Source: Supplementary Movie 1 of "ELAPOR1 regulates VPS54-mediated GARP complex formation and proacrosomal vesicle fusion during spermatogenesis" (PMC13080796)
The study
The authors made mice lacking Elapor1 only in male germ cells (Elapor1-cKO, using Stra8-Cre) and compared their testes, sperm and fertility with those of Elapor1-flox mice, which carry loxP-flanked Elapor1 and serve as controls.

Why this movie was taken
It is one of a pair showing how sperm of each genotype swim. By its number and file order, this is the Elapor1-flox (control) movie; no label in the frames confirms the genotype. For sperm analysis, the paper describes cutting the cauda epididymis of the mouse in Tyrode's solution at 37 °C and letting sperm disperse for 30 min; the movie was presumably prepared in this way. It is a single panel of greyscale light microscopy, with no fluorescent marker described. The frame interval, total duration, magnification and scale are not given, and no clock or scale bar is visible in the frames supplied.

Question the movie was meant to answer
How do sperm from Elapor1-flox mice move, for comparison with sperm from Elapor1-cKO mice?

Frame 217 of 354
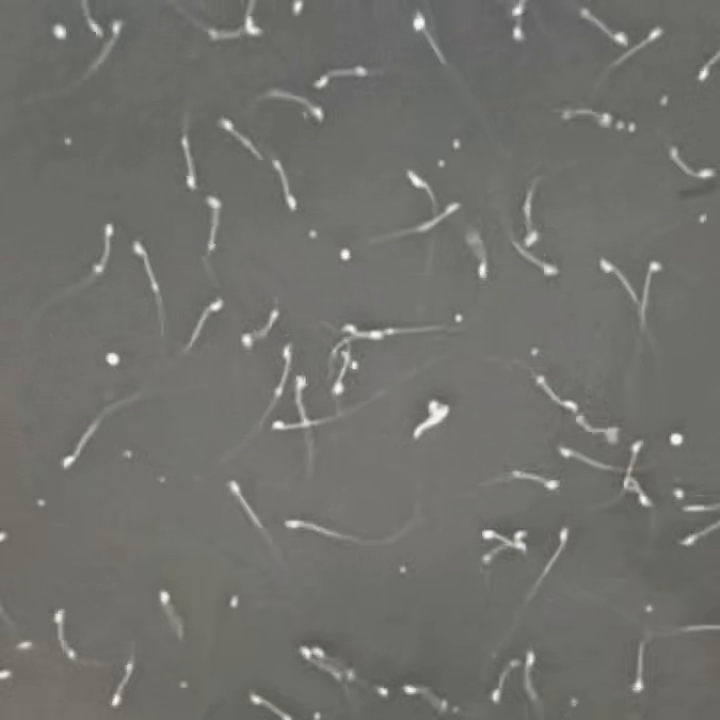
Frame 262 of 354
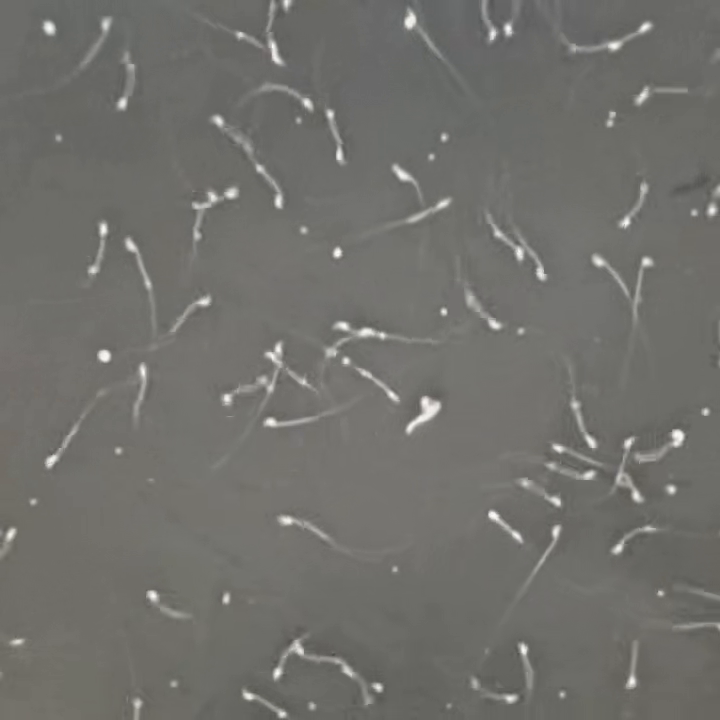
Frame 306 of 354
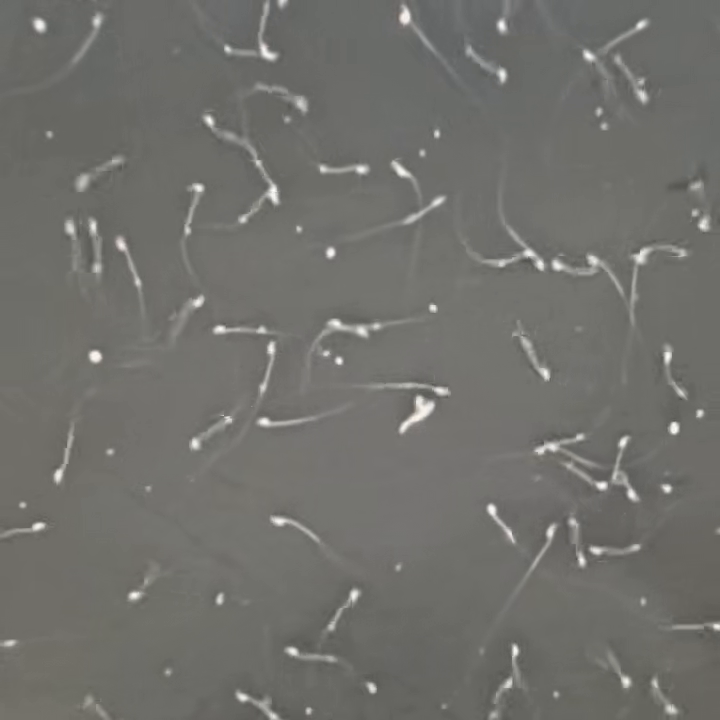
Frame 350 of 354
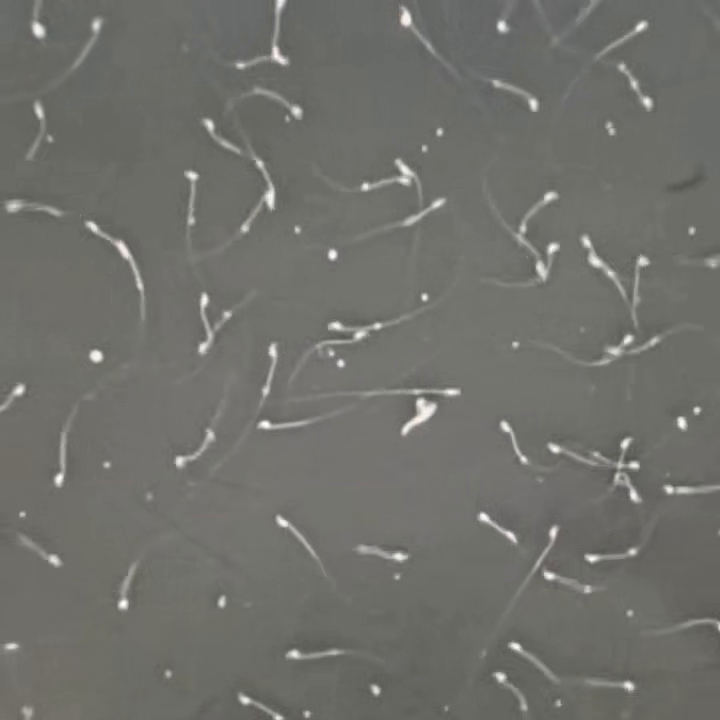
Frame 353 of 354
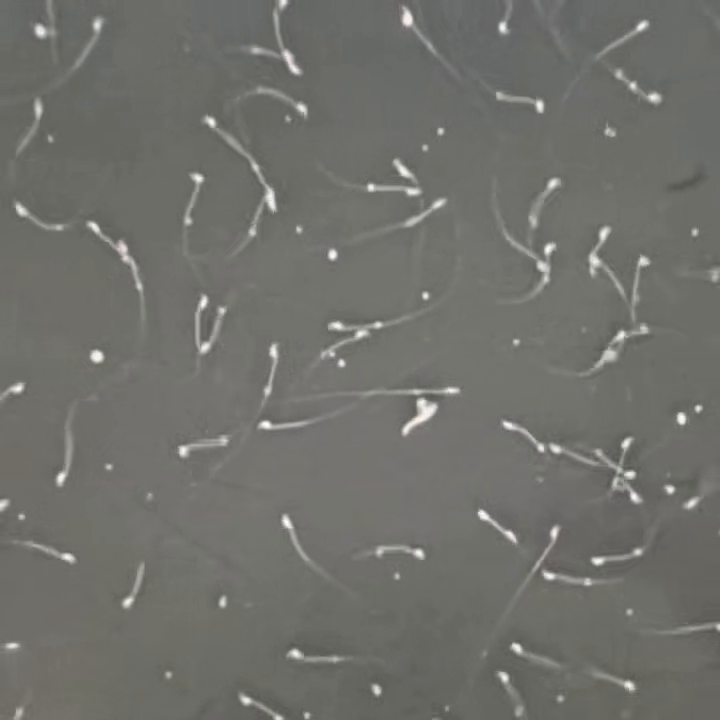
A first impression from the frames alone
One control swimmer appears to reverse its turning sense. Seen: the cell heads right at 282-292, is sharply hooked with its head down at 302, points down and right at 306-312, and points right again at 322-332. That is a clockwise turn followed by a counterclockwise one. Notes 15 and 16 appear to describe these as separate events, but head positions in the close-ups are continuous, so it is probably one cell. Established: the side of the mouse sperm head facing the glass can set turning direction. Inference: a turning bias fixed per cell is then too simple. The cell may have rolled over, or the side of its dominant bend may have switched, as calcium signalling can do. Head yaw undersampled in these panels is the main ordinary alternative.

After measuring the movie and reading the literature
Swimming mouse sperm briefly turns the other way
One control mouse sperm that was steadily curving anticlockwise stalled, swung about 90 degrees clockwise, stalled again and then resumed its anticlockwise curve, an event that resembles the brief attachment or rolling already described in mouse sperm.

What cannot be tested comes first: this movie does not show which side of the head faces the glass, depth, calcium or the frame interval, so the cause of the event stays inferred. It rests on one cell and one event.

The first reader asked whether one control sperm really reverses its turning sense. I corrected the drift, removed repeated frames and followed the cell through every unique frame. It is one cell, traceable from frame 218 to 341. Averaged over about one beat, it turns steadily anticlockwise until 288, swings clockwise by 89 degrees by 305, and turns anticlockwise again, regaining its heading by about 330. The largest earlier backslide was 19 degrees. A neighbour turning nearly on the spot rotated 162 degrees with no more than 12 degrees of backslide. A stuck reference cell stayed in place. The observation stands.

The meaning is more modest. The clockwise episode is not a sustained new circling sense: it is one large bend between two near-still straight poses. I tested two possible contacts. A snag on a stuck neighbour's tail was not supported. A small static dot fits better: the tail lies within 3.5 pixels of it in all 12 unique stall frames, and moves off by more than 10 pixels when the large bend starts and when beating resumes. Against this, the cell was equally close in 10 of 49 other frames without stalling, the second contact point slides, and part of the second drop in movement is shared by other regions. Brief contact and release is my best reading, at about even odds. A temporary roll is the main rival; head brightness gave no clear sign of it.

Among 20 other clean beating tracks, none swung 80 degrees both ways and one, unchecked, swung 50. The filter would have missed this cell, so no rate follows. The knockout movie offers no test because its sperm are nearly all immotile.

The source paper's motility passages, Figures 2 and 3 and supplementary text contain no turning analysis. The behaviour itself is in print: Babcock and colleagues (PMC4354980, opened) showed a mouse sperm changing circling direction and back by rolling, and release from transient attachment giving new paths. That a turning bias fixed for each cell is too simple is therefore already established. Only the time course, stall, one opposite bend, stall, resume, differs, and in a single low-resolution cell beside debris it deserves a low score.

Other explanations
1. Sparse rolling onto the other head cheek and back: about 33%. For: Babcock 2014 Fig. 4F reports such a temporary reversal in a free mouse sperm. Against: only about one bend, two stalls, no clear brightness switch. Untested: head side unresolved.
2. Internal (calcium) switch of dominant bend side: about 10%. For: one exaggerated bend. Against: immediate return. Untested: no calcium signal.
3. Frames misrepresenting yaw: about 3%. Every unique frame was used and the dip is 89 deg against an earlier backslide of 19 deg; aliasing of a faster true beat cannot be excluded without the frame interval.
4. Identity swap: about 1%, against frame-by-frame continuity.
5. Flow or slide movement at the drift: about 3%. Drift coincides in time, but the stuck reference did not move and free debris was not available to test flow.

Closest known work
PMC4354980 (Babcock, Wandernoth and Wennemuth 2014; opened). Same: a mouse sperm switches turning direction and back (Fig. 4F), and release from transient attachment allows a new orientation and path (Fig. 5). Different: they resolve head side and see several beats per turning sense; here one bend lies between two stalls, and possible contact is along the tail, not at the head. That time course is all that is left as new.
Abstracts only, not opened: PMC6023239 (alternating CW and CCW rolling in mouse sperm), PMC9502204 (clockwise path chirality of demembranated murine sperm), PMC8812456 (behavioural switching and calcium in human sperm).

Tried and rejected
First registration script failed and was rerun. Head hook or cheek: unresolved. Head brightness as a roll reporter: no clear change. Dot as a drift reference: window contaminated by the swimmer, V-pair head used. Snag on the stuck neighbour's tail: not supported by tail tracing. Rate of reversals: 114 long tracks, only 20 clean and beating, and the filter would miss this cell. Negative control: track 8, turning nearly on the spot, rotated anticlockwise 162 deg net with at most 12 deg of clockwise backslide.

